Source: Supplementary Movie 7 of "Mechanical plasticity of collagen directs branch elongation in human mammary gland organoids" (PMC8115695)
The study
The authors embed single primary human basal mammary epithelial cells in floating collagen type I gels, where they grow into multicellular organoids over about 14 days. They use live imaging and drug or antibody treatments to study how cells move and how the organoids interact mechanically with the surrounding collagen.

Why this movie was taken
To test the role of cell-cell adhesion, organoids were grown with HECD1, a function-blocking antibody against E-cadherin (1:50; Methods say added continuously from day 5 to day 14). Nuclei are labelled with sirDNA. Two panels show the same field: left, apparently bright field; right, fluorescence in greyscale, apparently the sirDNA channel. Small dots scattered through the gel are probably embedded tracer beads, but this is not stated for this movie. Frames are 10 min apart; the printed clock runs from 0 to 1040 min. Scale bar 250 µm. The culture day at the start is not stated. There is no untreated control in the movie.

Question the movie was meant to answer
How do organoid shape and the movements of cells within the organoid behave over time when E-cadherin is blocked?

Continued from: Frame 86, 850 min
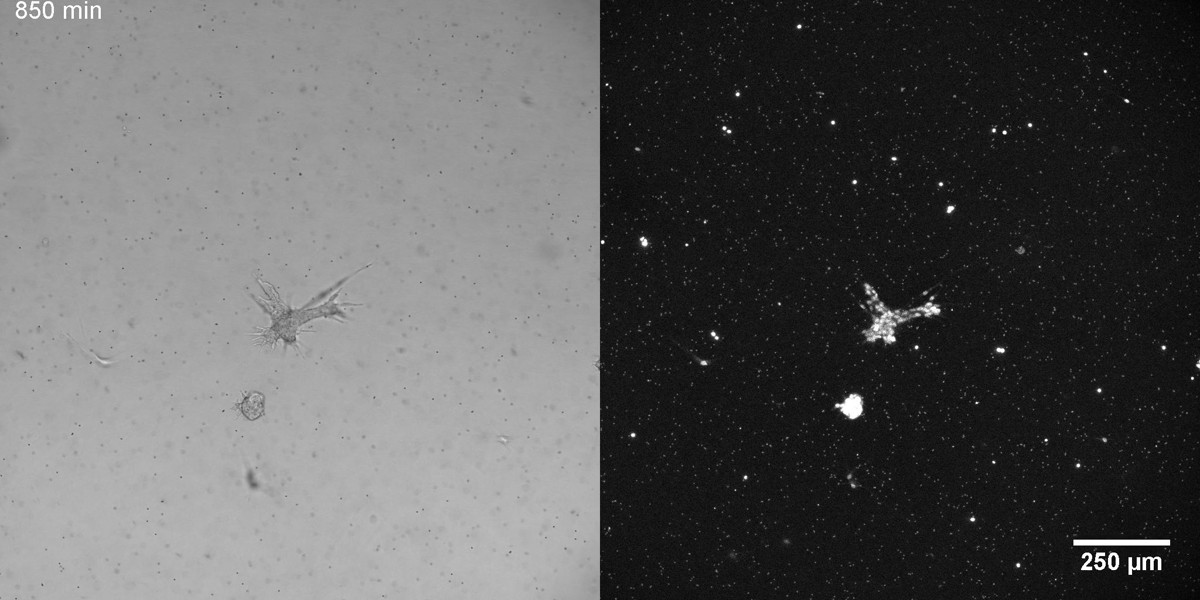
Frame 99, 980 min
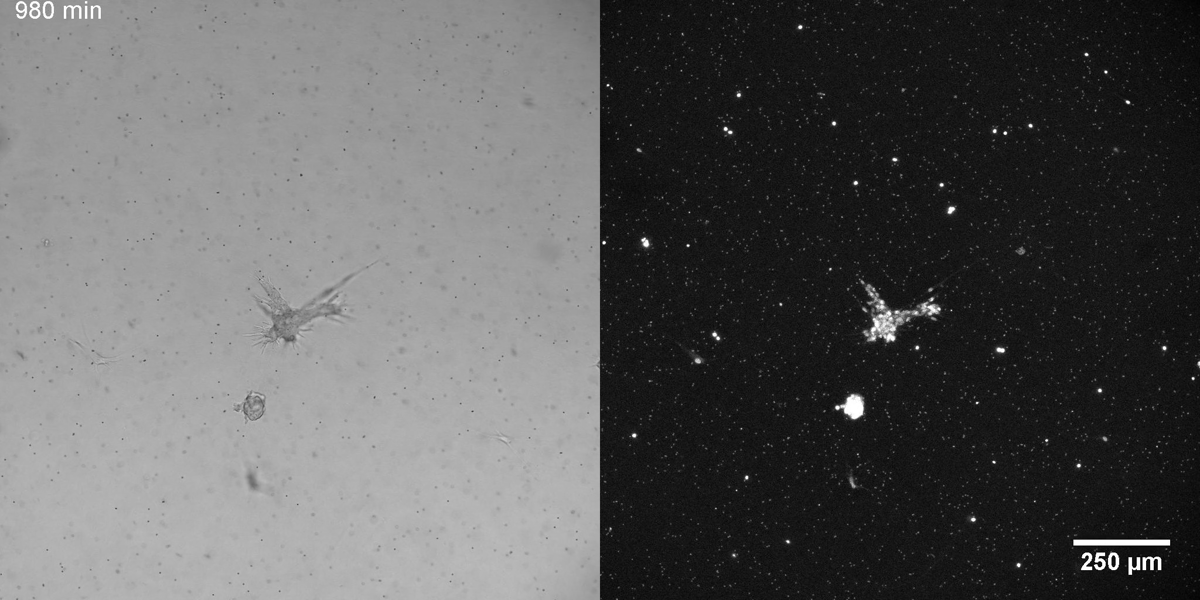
Cells extend along leading processes and follow them while the organoid keeps its two-armed plan. The long process beside the bridge reaches about 30 µm farther into the gel, while its nucleus advances by about 15 µm, so protrusion still outpaces the cell body. The continuous arm, which had withdrawn until about 890 min, now reverses: it narrows to a finer point and re-extends by roughly 20 µm. Nuclei still fill the bridge. At the outlying group, the long fine process that pointed away from the core is withdrawn by about 910 min, while from about 920 min a nucleus steps out on the group's other flank. Single protrusions are thus made and lost while the arm stays.

The isolated spindle cell speeds up: its body moves 15–20 µm toward its long process, so the polarity seen at 850 min marked its direction of travel. It needs no neighbour for this, which suggests that collagen grip alone can drive such movement.

In the compact cluster, the protruding nucleus rounds off on a thin stalk again, but the cell stays tethered. The star-shaped structure's two spots become one curved, elongated signal, making division or fragmentation less likely. Particles around the organoid have converged by about 5 µm, and faster than before, so its pull is growing. HECD1's contribution remains unresolved.

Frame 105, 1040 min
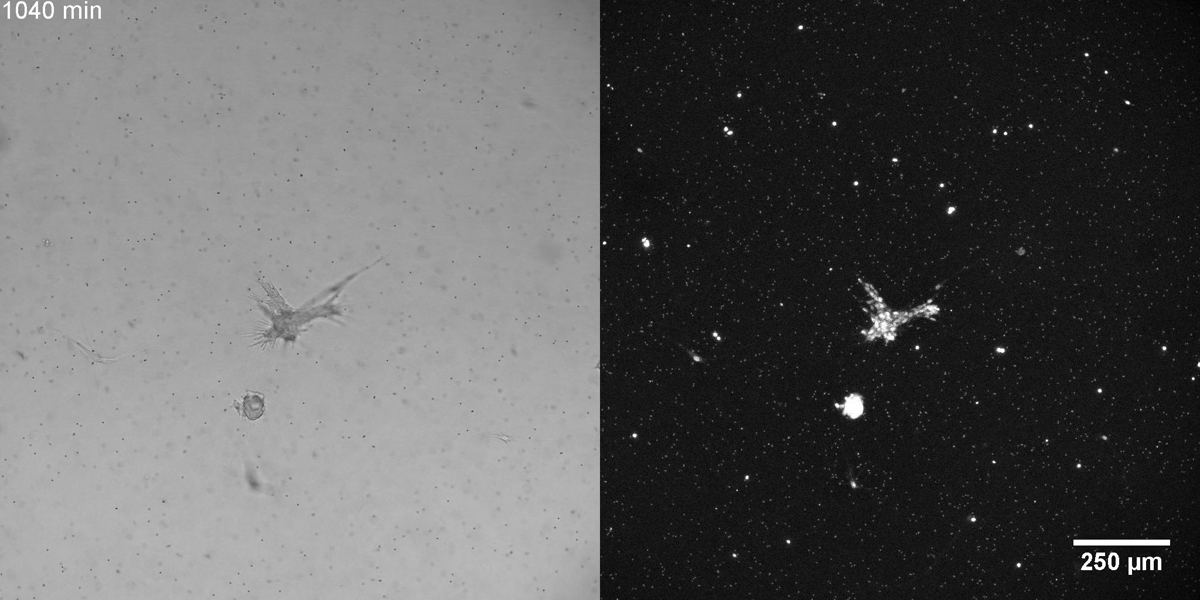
Cell bodies now follow the leading processes into the organoid's outer reaches. On the long track, the nucleus moves roughly 20 µm outward in the hour, its fastest stretch, while bright field shows the cell body thickening farther along and the tip holding steady. Protrusion no longer outpaces the body here. In the continuous arm, a nucleus brightens and fills the fine point that extended by 980 min. The bridge stays occupied, and the nucleus that left the group's flank stays beside it.

The compact cluster's protruding nucleus elongates but stays out on its stalk, neither freed nor drawn back. The star-shaped structure's nuclear signal contracts to one end with a faint tail, perhaps by cell shape change or focus. The spindle cell creeps only a few micrometres.

Across the movie, the organoid keeps a branched plan while cells move back and forth along the bridge and one cell travels about 100 µm outward on a neighbouring track. Throughout, the organoid draws the surrounding gel toward itself, by 6–7 µm in the end, so its cells transmit force to collagen despite the antibody. Collagen grip and remaining junctions probably support the form. Without an untreated control in this movie, the effect of blocking E-cadherin remains unresolved.

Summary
Basal mammary cells grip collagen through integrins and pull with actomyosin, while junctions hold neighbours together. In this movie, under E-cadherin blocking, the organoid kept its core and two arms for over 17 hours as cells shifted inside them. The bridge to the outlying group was vacated by 130 min, when its one nucleus moved out into the group. It was refilled from both ends by 300 min and stayed occupied. Fine processes spanned the gap, so the arm never broke.

Beside the bridge, one cell left the core behind a long straight process. Its nucleus travelled about 100 µm outward from about 380 to 1040 min, near 10 µm per hour. The continuous arm's fine tip withdrew by roughly 35 µm between 430 and 890 min and then re-extended by about 25 µm. The compact cluster stayed whole; its protruding cell repeatedly separated and rejoined, ending on a stalk. Beneath a shared drift, tracer particles converged on the branched organoid by 6–7 µm, fastest in the last three hours, so it steadily contracted the surrounding gel. Collagen grip and remaining junctions probably preserved the form.

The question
The movie answers the descriptive question partly. Organoid shape was largely conserved: the two-armed plan is recognisable at 0, 430 and 1040 min, with one new slender extension clear by 510 min. Within it, cells moved both ways along the bridge, as its filling from both ends (220–300 min) and the group's loosening back toward the core (720–850 min) show. Persistent outward travel was seen in one cell on its own track, not in a coordinated group. Closely packed nuclei could not be tracked individually, so loss of coordination is not demonstrated. In related work, untreated branches show collective back-and-forth flow, and adding HECD1 slowed cells, ended collective movement and stopped tip extension within 15–24 h (PMC10903482). An untreated organoid in this paper's Movie 1 advanced one branch tip by roughly 50–80 µm in the same time, farther than either arm here, and pulled gel inward by a similar amount. That is one organoid at another magnification and perhaps another age. Without a matched control or proof of blocking, none of this can be firmly assigned to E-cadherin.

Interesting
First, the organoid kept pulling on collagen while E-cadherin was blocked. Particles about 200 µm away moved about 7 µm inward, with less movement farther out. Single cells gripping the gel may suffice for this, or other junctions may still add their forces. I am confident of the convergence, not of the mechanism. Myosin inhibition with bead tracking, in matched HECD1 and isotype-antibody gels, would test it.

Second, neighbouring structures behaved differently: one branched and pulled, while the compact cluster made no detectable inward pull of its own and kept drawing back a protruding cell. In other work basal cells form branches and luminal progenitors form spheres (PMC4582177), so cell state could differ; P-cadherin, desmosomes, antibody penetration or local collagen are alternatives. The difference is clear, but this is one example of each. Staining for lineage markers, junctions and bound HECD1 after imaging would help.

Third, on the long track the process led and the nucleus followed. The isolated spindle cell, which had already drifted about 30 µm by 430 min, polarised by 850 min and then sped up toward its long process. Perhaps both use the same integrin-based migration, without needing cadherin contacts. I am fairly sure of the order, less of the mechanism. Integrin β1 inhibition with sparse membrane labelling and collagen imaging would test it.

